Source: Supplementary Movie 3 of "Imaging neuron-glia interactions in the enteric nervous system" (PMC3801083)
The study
A technical report on live imaging of enteric neurons and glial cells, which lie very close together in the gut wall, and on ways to tell which cell type a calcium signal comes from, in cultures, animal tissue and human biopsies.

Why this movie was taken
It tests a genetically encoded calcium sensor in place of a loaded dye. The tissue is myenteric plexus dissected from the colon of a Wnt1-Cre;R26R-GCaMP3 mouse, in which neural crest derivatives, including both enteric neurons and glia, express GCaMP3 (shown in gray, brighter when calcium rises). No separate marker distinguishes the two cell types in the movie. A single panel shows a myenteric ganglion; ATP (10 µM, 20 s) is applied locally during the recording. The movie has 120 frames; the frame interval and the frame at which ATP is applied are not given. Scale bar 50 µm.

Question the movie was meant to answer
Does GCaMP3 fluorescence in the ganglion change when ATP is applied, and if so, where, when and in which cells?

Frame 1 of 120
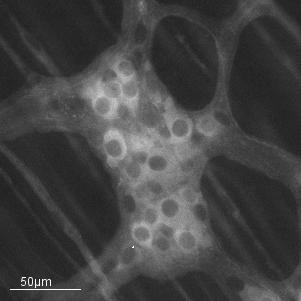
This is a myenteric ganglion, a node of the nerve network between the gut's muscle layers that drives motility. Its neurons exchange signals locally and, through thick connectives leaving its corners, with neighbouring ganglia; thinner strands crossing the gaps are probably nerve bundles running along the muscle. Enteric glia wrap the neurons and fill the spaces between them.

Both lineages carry GCaMP3, which stays largely in the cytoplasm, so many cells appear as bright rings around dark, round nuclei about 12 µm wide. The largest rings are probably neuronal cell bodies. The diffuse signal between them must mix glial bodies and processes with neurites, which this label cannot separate.

ATP is a transmitter here. In other work it opens P2X channels on enteric neurons, letting calcium in, and activates P2Y receptors on neurons and glia, releasing calcium from stores. Glia often respond strongly, so the test is whether the rings, the material between them, or both brighten.

The ganglion is probably at rest, assuming ATP has not yet been applied. Some cells, such as the upper cluster, are already brighter, but one frame cannot distinguish higher resting calcium from more sensor or thicker tissue. This frame therefore serves as the provisional baseline.

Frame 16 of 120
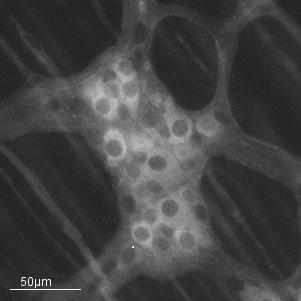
The ganglion stays close to rest: no large ringed cell or connective shows a lasting calcium rise, and the perinuclear rings and the neuropil and glial material between them keep about the same GCaMP3 signal. Either ATP has not yet reached the tissue or it has not yet evoked a detectable response; the steady signal cannot tell these apart, but it makes the first frame a more secure baseline.

It is not wholly silent. On the right side of the lower ganglion a small patch is about 15% brighter in the first three frames and fades over the next several, as expected from the tail of a spontaneous calcium rise in a cell or its processes.

The upper cluster and the large cell with an off-centre nucleus at the ganglion's left edge remain brighter throughout, so they were not caught at the peak of a brief transient. More sensor, thicker cytoplasm or a steadily higher resting calcium could each explain them. The lack of flashes in large cell bodies suggests little strong firing in these neurons, although single action potentials may raise calcium too little for GCaMP3 to report.

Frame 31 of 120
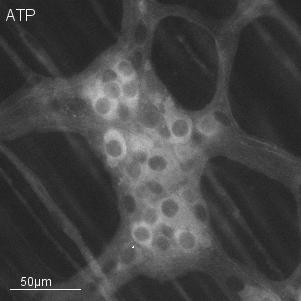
The ganglion has just reached the start of the ATP challenge, since the ATP caption first appears at this frame, and its cell bodies have not yet responded. The quiet frames were therefore recorded before ATP, so they are a true baseline, and the cells that were already bright did not owe that to the drug.

That baseline includes spontaneous activity. At frame 22 the web of material around and above the lower left ringed cell, roughly 20–25 µm across, brightens by about 10% within one frame and fades over about three. At frames 23–25 a row of bright beads appears along the ganglion's lower edge, the pattern expected of a varicose axon, and a fibre in the right connective rises slightly from about frame 25. These are probably brief bursts in neurites, although glial processes could share in the web-like flash. Small fibre flashes after ATP will need to be judged against this background.

The absence of a larger rise says little yet about purinergic receptors. ATP must still travel from the local perfusion tip and diffuse among tightly packed cells, where ectonucleotidases probably break some of it down, and P2Y-driven store release typically takes longer than P2X opening.

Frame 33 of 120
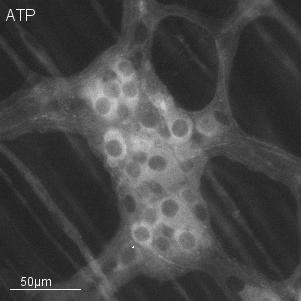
The first calcium rises to stand out after the ATP caption appear in thin processes and in material between the cells, while most neuronal-looking cell bodies stay near rest. A fine strand along the ganglion's lower edge lights up one frame after the caption appears and is already fading in the next. By then, a small patch has brightened between the large dim cell and the ringed cell on the upper right flank, along with short strands in the left connective. The larger perinuclear rings barely change.

The strands are probably axons: calcium entering a thin process has little cytoplasm to fill, so it can rise and fall quickly, through P2X channels or an action potential triggered elsewhere. Because fibres also flashed briefly before ATP, the lone lower strand may be spontaneous rather than a response. The patch is a better candidate for the start of the ATP response. Squeezed between cell bodies, it could be glia answering through P2Y receptors, though neurites cannot be excluded.

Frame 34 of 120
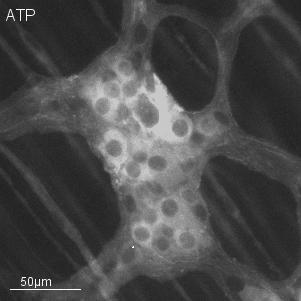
The ganglion now answers ATP strongly, and the response is centred on material wrapped around cell bodies. Within one frame, the small patch between the large dim cell and the ringed cell expands into a zone nearly 50 µm long on the upper right flank. It clips the display, so its peak cannot be judged. Its tapered, angular shape fills the gaps, and a thin bright rim traces the far side of the large dim cell, whose interior brightens far less, by about 20%, which light spreading from the bright surround could explain. That cell is probably a neuron expressing little sensor or responding weakly, enclosed by one or more glia releasing stored calcium through P2Y receptors. Bright neuronal cytoplasm or packed neurites remain possible without a glial marker.

Weaker rises appear around the upper cluster and in granular processes below the left-edge cell, while the lower ganglion stays near rest and its strand has faded. This uneven spread could reflect ATP's arrival, receptor differences or cell-to-cell signalling.

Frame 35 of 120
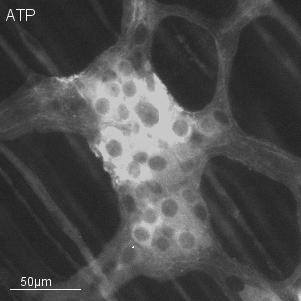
The ATP response has gone from patches to a near-synchronous calcium rise across the upper and middle ganglion. In one frame, the zone on the right flank merges with the weaker rises around the upper cluster and left-edge cell. Because those sites had already begun to rise, cells were probably recruited at several foci as ATP arrived, rather than by one wave spreading from the flank, although glial coupling or released ATP could help.

The material between cell bodies forms an almost continuous sheet, as expected if a glial network is releasing stored calcium. The large dim cell remains darker than the sheet across its body, though its interior is now about 35–45% above rest. The other dark discs are mostly nucleus-sized: neuronal cytoplasm may have risen too and merged with its surroundings, since the display is clipped.

A strand at the upper left corner also brightens. The lower ganglion is only starting, with modest rises between its ringed cells, while most connectives stay near rest. Clipping may exaggerate the sharp borders.

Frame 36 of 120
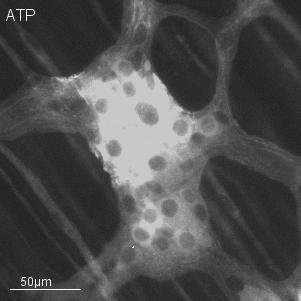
The calcium rise is now filling in the upper and middle ganglion rather than advancing far beyond it. GCaMP3 signal closes the remaining gaps, including the strip of quieter tissue above the left-edge cell, and reaches the ganglion's upper left corner, where it stops abruptly at the left connective.

Several paler nucleus-sized discs disappear and others shrink, including the large dim cell, which is being covered from its upper left side. Cytoplasm or glial processes above and below these profiles have probably brightened enough to mask them, since the display is clipped; calcium rising inside nuclei is possible if they hold some sensor. The left-edge cell's nucleus stays darkest, about 20% above rest, whereas the core of the large dim cell is more than 40% above it. Light from the surrounding sheet could account for that, but a modest rise in the cell itself can no longer be excluded.

In the lower ganglion, the material between ringed cells brightens as a separate focus, with dimmer tissue between it and the main sheet. That favours local recruitment by ATP over one continuous wave. Faint strands in the upper connective also rise, probably axons or glial processes.

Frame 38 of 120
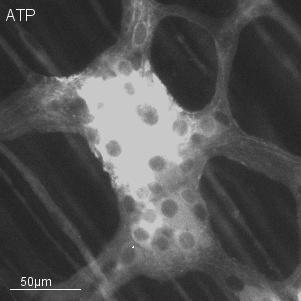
The calcium rise is still building but spreading more slowly, and it now reaches cells in the connectives. In the upper connective, a thin rim brightens around an elongated dark profile about 17 µm long and 9–10 µm wide. That is larger than a glial nucleus should be, since whole glial cell bodies in mouse colon average about 14 by 7 µm [PMC4639702], so a glial process wrapped around a quieter cell body is more likely than cytoplasm around a glial nucleus. Fine strands where the left connective joins the ganglion also rise, while the connectives farther out stay near rest, as expected if ATP is most concentrated near the ganglion or the signal is passing outward through coupled glia.

Inside the ganglion, two nuclear profiles near the upper left shrink steadily. The large dim cell continues to be masked from one side, in a granular pattern that suggests overlying processes. Its core also brightens, to about half above rest, so stray light or a weak response of its own could contribute.

Brighter tissue around a small cell now nearly bridges the main sheet and the lower focus. Because both began separately, this looks more like independently activated regions merging than a single advancing wave.

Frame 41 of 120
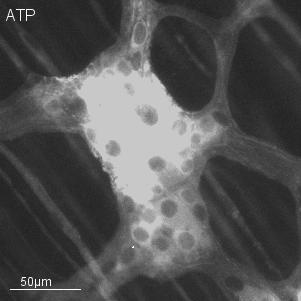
The ganglion is now recruiting cells at its margins, while the response in its middle has nearly stopped spreading. Where the right connective joins, GCaMP3 signal rises step by step around several cells. A small one below the ringed cell, previously a plain dark profile, now shows a bright ring around a smaller dark centre, as expected if calcium rises in its perinuclear cytoplasm, though a glial wrap would look similar. Its larger neighbour nearer the connective, already moderately bright at rest, is only beginning to rise. The main sheet engulfs the small cell at its lower tip, while a diagonal strip beside it stays dim, perhaps a fibre bundle that responds weakly.

A new patch brightens at the ganglion's lower edge, apart from the main sheet, which again favours local recruitment by ATP. In the upper connective, the rim becomes brighter and closed, thickest at its ganglion end, so one responding cell is plausible, perhaps a glial cell whose thicker body lies at that end and whose process sheathes the profile.

The large dim cell is hardly masked any further, although its interior is now more than half above rest. Clipping hides whether calcium in the sheet is rising, steady or already falling.

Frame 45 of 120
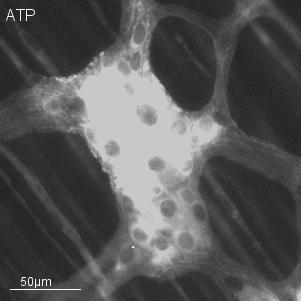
The main calcium response and the separate lower focus have now joined, so the active region runs almost the length of the ganglion. A pale, nucleus-sized profile between them fades over several frames and is then masked as the last gap closes. Calcium probably rose in its own cytoplasm or in glial processes over it. The lower-edge patch also strengthens locally, which again fits convergence of separately activated regions, although glial coupling could have closed the gap.

On the right side of the lower ganglion, several large dark profiles remain distinct within moderately bright material. Lower ATP exposure, weaker receptor responses or less sensor could explain this.

Cells where the right connective joins, and others along the upper left margin, continue to brighten, while the connectives farther out barely change. The rim in the upper connective is levelling off near its peak, so calcium there is still high rather than clearing. The large dim cell's interior also levels off, still well below the clipped sheet but clearly above its resting brightness.

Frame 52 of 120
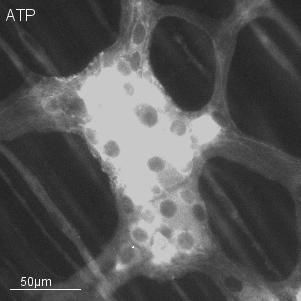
The ganglion has moved into a mixed phase: calcium is starting to fall in some regions while individual cells are still being recruited. In the tissue that had just joined the main sheet to the lower focus, GCaMP3 signal drops below clipping and a pale nucleus-sized profile reappears, so calcium is probably being pumped back into stores or out of the cells there. The upper right margin and the upper connective's rim also dim, the first clear clearance in that connective. The ATP caption is still on, so receptor desensitization, store depletion or local ATP breakdown could contribute.

Meanwhile, the moderately bright cell near the right connective climbs over several frames until its nuclear profile is masked, leaving an angular, cell-sized body about 20 µm wide. A dark profile in the lower ganglion then fills similarly. These confined late rises favour calcium increasing in the cells' own cytoplasm, possibly in neurons responding later than the surrounding material, although overlying glia remain possible. The large dim cell's interior begins to fall along with its surroundings, as stray light or a weak response of its own would both do.

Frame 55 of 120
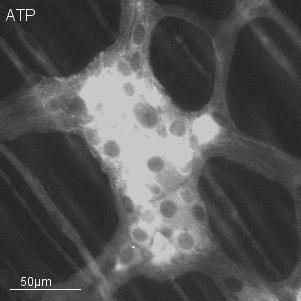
Calcium clearance now spreads through the main responding sheet, although the ATP caption is still on. GCaMP3 signal drops below clipping along the upper right and lower left margins, while small dark profiles emerge progressively inside the sheet. One, beside the ringed cell on the upper right flank, lies where a strong early rise began, so this region is among the first to recover visibly. It measures roughly 6 by 8 µm, smaller than the large nuclei, and may be a glial nucleus; that modestly supports glia as major responders. Thin margins may drop below clipping first simply because they contain less sensor.

The large dim cell is being uncovered on its granular side, as expected if calcium is falling in processes over it. The upper connective's rim also fades further. By contrast, the late-responding cell near the right connective stays clipped and looks rounder as its edges dim, favouring a sustained rise in its own body. The lower focus changes little.

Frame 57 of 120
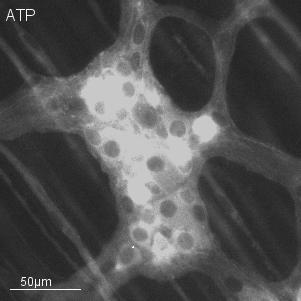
Calcium clearance is now breaking the responding sheet into islands. Over two frames GCaMP3 signal falls below clipping along a band from the ganglion's left margin, above the left-edge cell, toward the large dim cell, leaving the upper cluster separate from the middle sheet. The band includes the quieter strip that filled late during the rise; filling late and clearing early fits a smaller calcium rise or less sensor there. The upper cluster was already bright at rest, so its remaining clipped does not prove that it clears calcium more slowly.

Two nucleus-sized profiles reappear stepwise beside this band, and patches open along the lower left of the sheet, so calcium is falling at many sites rather than from the edge alone. The lower focus, steady until now, begins to clear too: a pale centre emerges inside a bright surround, suggesting a responding cell body. The late-responding cell near the right connective stays clipped, its outline only slightly smaller.

ATP is still captioned, so this could reflect desensitization, store depletion or ATP breakdown alongside pumping.

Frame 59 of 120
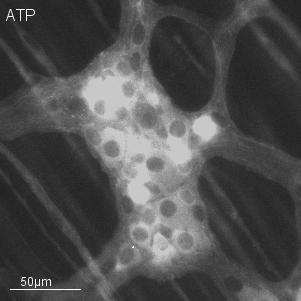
Calcium clearance is now resolving the middle of the responding sheet into separate cell-sized regions. Over two frames, GCaMP3 signal falls below clipping through a granular gap between the central sheet and the bright body below the ringed cell on the upper right flank. A second bright body, in the narrow lower part of the sheet, also separates further. Each is about 15–20 µm across, so they are probably single cells, or tight pairs, with a larger calcium rise, slower clearance or simply more sensor.

A profile of roughly 9 by 7 µm emerges stepwise above a larger, persistently dark nucleus; its size again suggests a glial nucleus. Beside the left-edge cell's nucleus, however, the remaining bright patch could be that cell's own cytoplasm. Neuronal cell bodies may therefore have contributed more to the sheet than the earlier glial reading implied.

The lower focus keeps dimming around its pale centre, while the late-responding cell near the right connective stays clipped, consistent with its later start.

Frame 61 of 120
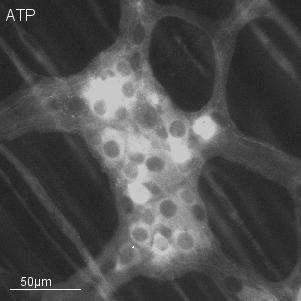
Calcium keeps falling in the middle of the ganglion, where the responding material is resolving into neighbouring cells. Over two frames, the central patch beside the left-edge cell drops below clipping and becomes mottled, while a thin darker line separates it from that cell's cytoplasm. The bright zone beside the left-edge cell's nucleus now looks more clearly like part of its own cell body. This supports a neuronal share in the merged sheet, but the cell was already bright at rest, so its brightness alone does not measure its response to ATP.

Below the central patch, a paler profile about 10 µm wide becomes more distinct, as expected if calcium is falling in the cell or in glial processes over it. The upper cluster frays only slightly at its margins. The bodies below the ringed cell and in the narrow lower part of the sheet stay clipped, as does the late-responding cell, extending the cell-to-cell differences in response size, clearance or sensor content.

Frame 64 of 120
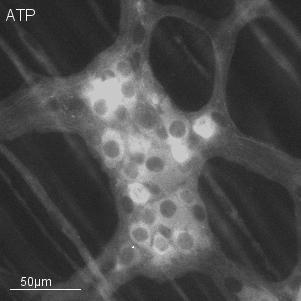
Calcium clearance has now reached some of the bodies that stayed bright longest. In the late-responding cell near the right connective, GCaMP3 signal begins to fall below clipping as small darker specks open inside it from about frame 62. The body in the narrow lower part of the sheet then becomes mottled, with a greyer interior inside a brighter edge. That pattern fits cytoplasm around a re-emerging nucleus and modestly supports a rise within single cell bodies, although neither nucleus is clear yet and a glial wrap could look similar.

Around them, the central patch keeps fading, leaving the left-edge cell as a distinct cytoplasmic ring. In the lower focus, dimming surroundings expose a thin bright rim around a pale centre about 10 µm wide. The body below the ringed cell narrows but stays clipped, as does most of the upper cluster. Because the late cell started well after the sheet, its delayed clearance need not mean slower calcium pumping.

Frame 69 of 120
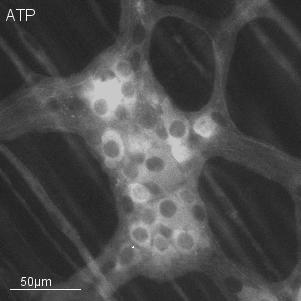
Calcium is now falling inside the long-lasting bright bodies, which are beginning to look like ordinary cells again. The body in the narrow lower part of the sheet loses GCaMP3 signal steadily, leaving a greyer, roughly nucleus-sized centre within a brighter rim. The late-responding cell near the right connective follows, with a mottled centre and brighter edge. This strengthens the case that calcium rose in the cytoplasm of these cells, although a glial wrap still cannot be excluded and their type remains unproven.

In the lower focus, the thin rim around the pale centre fades gradually, along with the material at the ganglion's lower edge, so clearance there involves both cell bodies and the tissue around them. The left-edge cell's cytoplasmic ring stands out more clearly as its surroundings dim.

The body below the ringed cell and the core of the upper cluster remain clipped. Recovery is thus gradual and uneven, and it continues under the ATP caption, leaving desensitization or ATP breakdown possible contributors alongside calcium pumping.

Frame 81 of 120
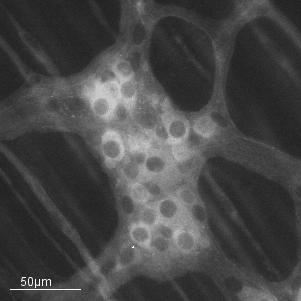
Calcium recovery now extends to the last strongly responding cells and continues after ATP delivery ends: the caption disappears after frame 70. If it marks the full 20 s, frames are about 0.5 s apart, so the first strong patch came about 1 s after ATP onset and the last clipped bodies took over 20 s to fade. Clearance began well before ATP stopped and shows no obvious step when it does. Washout was therefore not its trigger; desensitization or store depletion, with continued pumping, fits better.

The body below the ringed cell drops below clipping and nearly blends with its surroundings, while the late-responding cell and the narrow-part body fade further. In the upper cluster, a dark speck widens into a nucleus-like profile about 10 µm across, suggesting a cell body whose cytoplasm had masked its nucleus. In the lower focus, the thin rim disappears, leaving a dim profile, so that rim was a calcium response rather than resting brightness.

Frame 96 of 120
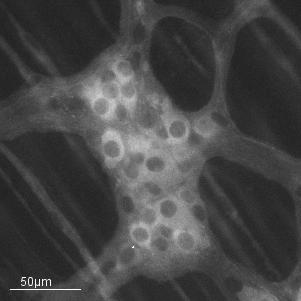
The ganglion is in the slow tail of recovery: calcium keeps falling in the last responders, and no cell visibly responds anew. The body in the narrow part of the sheet and the one below the ringed cell fade almost into the surrounding tissue, so most of their brightness was evoked by ATP rather than due to abundant sensor. The late-responding cell dims gradually around a faint centre and is now within a few percent of its brightness before ATP. It was a moderately bright ring at rest, so the contrast it keeps with its darker neighbours does not mean that its calcium is still raised.

In the upper cluster, the mottled nucleus seen earlier clears into a round profile about 12 µm wide within a cytoplasmic ring. That size and arrangement suggest a neuron, though overlying glia could have helped mask it.

The left-edge and ringed cells change little while these others fade, so bleaching alone cannot explain the loss. The gradual decline fits continued pumping of calcium into stores and out of cells, much slower than the initial rise.

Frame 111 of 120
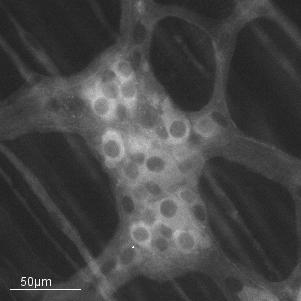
The ganglion is close to its resting state, and its cell bodies show no new response, but one axon fires visibly. At frames 106–108 the fine strand along the lower edge brightens by about 20% within two frames and fades over the next few, with no ATP caption. It is the same strand that flashed just after the caption first appeared, so that earlier flash may have been spontaneous too. This fits an axon carrying bursts of action potentials and shows that fibres remain active after the exposure.

The late-responding cell near the right connective has returned to its brightness before ATP, with a greyer, rounded centre inside a faint rim as at rest, so its calcium response is reversible. The left-edge, ringed and upper-cluster cells hold nearly steady within a few percent of their brightness before ATP, supporting a resting difference in sensor or calcium. The large dim cell is also back at its resting level. If the ATP caption marked 20 s, about as long again has passed without a rebound or oscillation in the cell bodies.

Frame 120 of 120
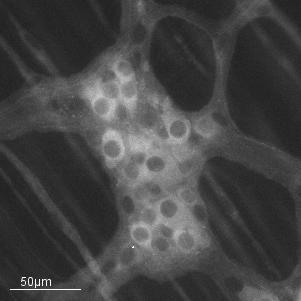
The ganglion ends the recording near rest: no cell clearly changes its calcium over these last frames. The small differences in how sharply nuclei appear, such as the pale one above the lower ringed cells, come and go between frames and fit slight focus shifts. The late-responding cell near the right connective matches its brightness before ATP, so its recovery looks complete.

GCaMP3 therefore reports a clear, reversible rise after ATP, recruited at several sites within the ganglion, strong in material around cell bodies and also probable in some bodies themselves. The large dim cell's interior rose by about half and recovered with the sheet, which could be stray light or a weak response. The early gap-filling pattern favours glia, probably through P2Y-driven store release: in mouse submucosal ganglia a P2Y1 agonist raises calcium mainly in glia [PMC5403822]. Without a cell marker or receptor blocker, neither cell type nor pathway is proven here. The steady finish, with the lasting outlines of ringed cells, argues against gross damage from this single exposure; whether the cells could respond again was not tested.

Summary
A myenteric ganglion pairs neurons with glia that ensheathe them, and both can sense ATP. Before ATP (frames 1–30), GCaMP3 outlined mostly quiet cell bodies, with brief spontaneous flashes in a web of processes in the lower ganglion (frames 22–24) and in beaded fibres (frames 23–25). The ATP caption runs from frame 31 to 70; if that is 20 s, frames are about 0.5 s apart. A patch between cells rose by frame 33 (about 1 s). By frame 35 (about 2 s), material around cell bodies formed a near-continuous active sheet. Separate foci joined it by frame 45 (about 7 s), which favours recruitment at several sites over one travelling wave.

The brightest area was largest near frame 48 (about 8.5 s). By frame 52 (about 11 s), calcium was falling in places while other cells still rose. At frame 64 (about 17 s), several cell-sized bodies and the upper cluster's core stayed bright. By frame 120 (about 45 s), cell bodies, including the late-responding cell by the right connective, were back near their brightness before ATP. A single axon flashed again at frames 106–108.

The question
Yes: GCaMP3 fluorescence rises strongly and reversibly after ATP. The movie answers "whether" clearly, and "when" and "where" mostly. Frames 1–31 give the baseline, frames 33–35 the onset in the upper and middle ganglion, frames 35–52 recruitment of the lower ganglion and margins, and frames 52–120 recovery. Connectives farther out changed by only about 15%. Display clipping hides peak size and timing, and seconds depend on the caption marking 20 s.

"In which cells" is answered only partly. Early gap-filling (frames 34–35) suggests glia, while bodies isolated at frame 64 show that individual cells, possibly including neurons, also responded. A companion movie of the same ganglion supports this split: a brief electrical stimulus lights the fibre tracts and a few ringed cells within about a frame, while much of the material that ATP drives to clipping brightens far less. ATP therefore does not simply repeat an electrically driven volley. In mouse submucosal ganglia a P2Y1 agonist acts mainly on glia, after about 3 s [PMC5403822]. Without a marker, neither type is proven here.

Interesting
1. Calcium falls while ATP is still captioned (frames 52–64). Receptor desensitization, store depletion or ATP breakdown could explain it. I am confident of the fall, not its cause. Test it with a non-hydrolysable agonist, paired ATP pulses, and store or calcium-entry blockers.

2. The large dim cell, roughly 17 µm across, stays well below its clipped surroundings (frames 35 and 52), yet its core rises by about half and recovers with them. Other dark profiles in the sheet rise by roughly 30–70%, so stray light could explain it; a weak response or little sensor could too. It is not safe to call it unresponsive. Test it with confocal sectioning, a depolarizing stimulus or ionophore, then HuC/D, S100β and GCaMP staining.

3. Bodies unremarkable at rest, in the narrow part of the sheet and below the upper-right ringed cell, outlast most neighbours (frame 64) and then fade (frame 120). They could be a cell class with stronger store release or slower clearance. In the companion movie the one below the ringed cell also brightens before the electrical stimulus, so it can raise calcium on its own. The late-responding cell by the right connective rises only about 10% to that stimulus but clips after ATP, so it may be driven by ATP rather than by fibre activity. The differences are clear; their meaning is uncertain. Test them with unsaturated, repeated ATP trials, P2X and P2Y blockers, and post-hoc identification of the cells.

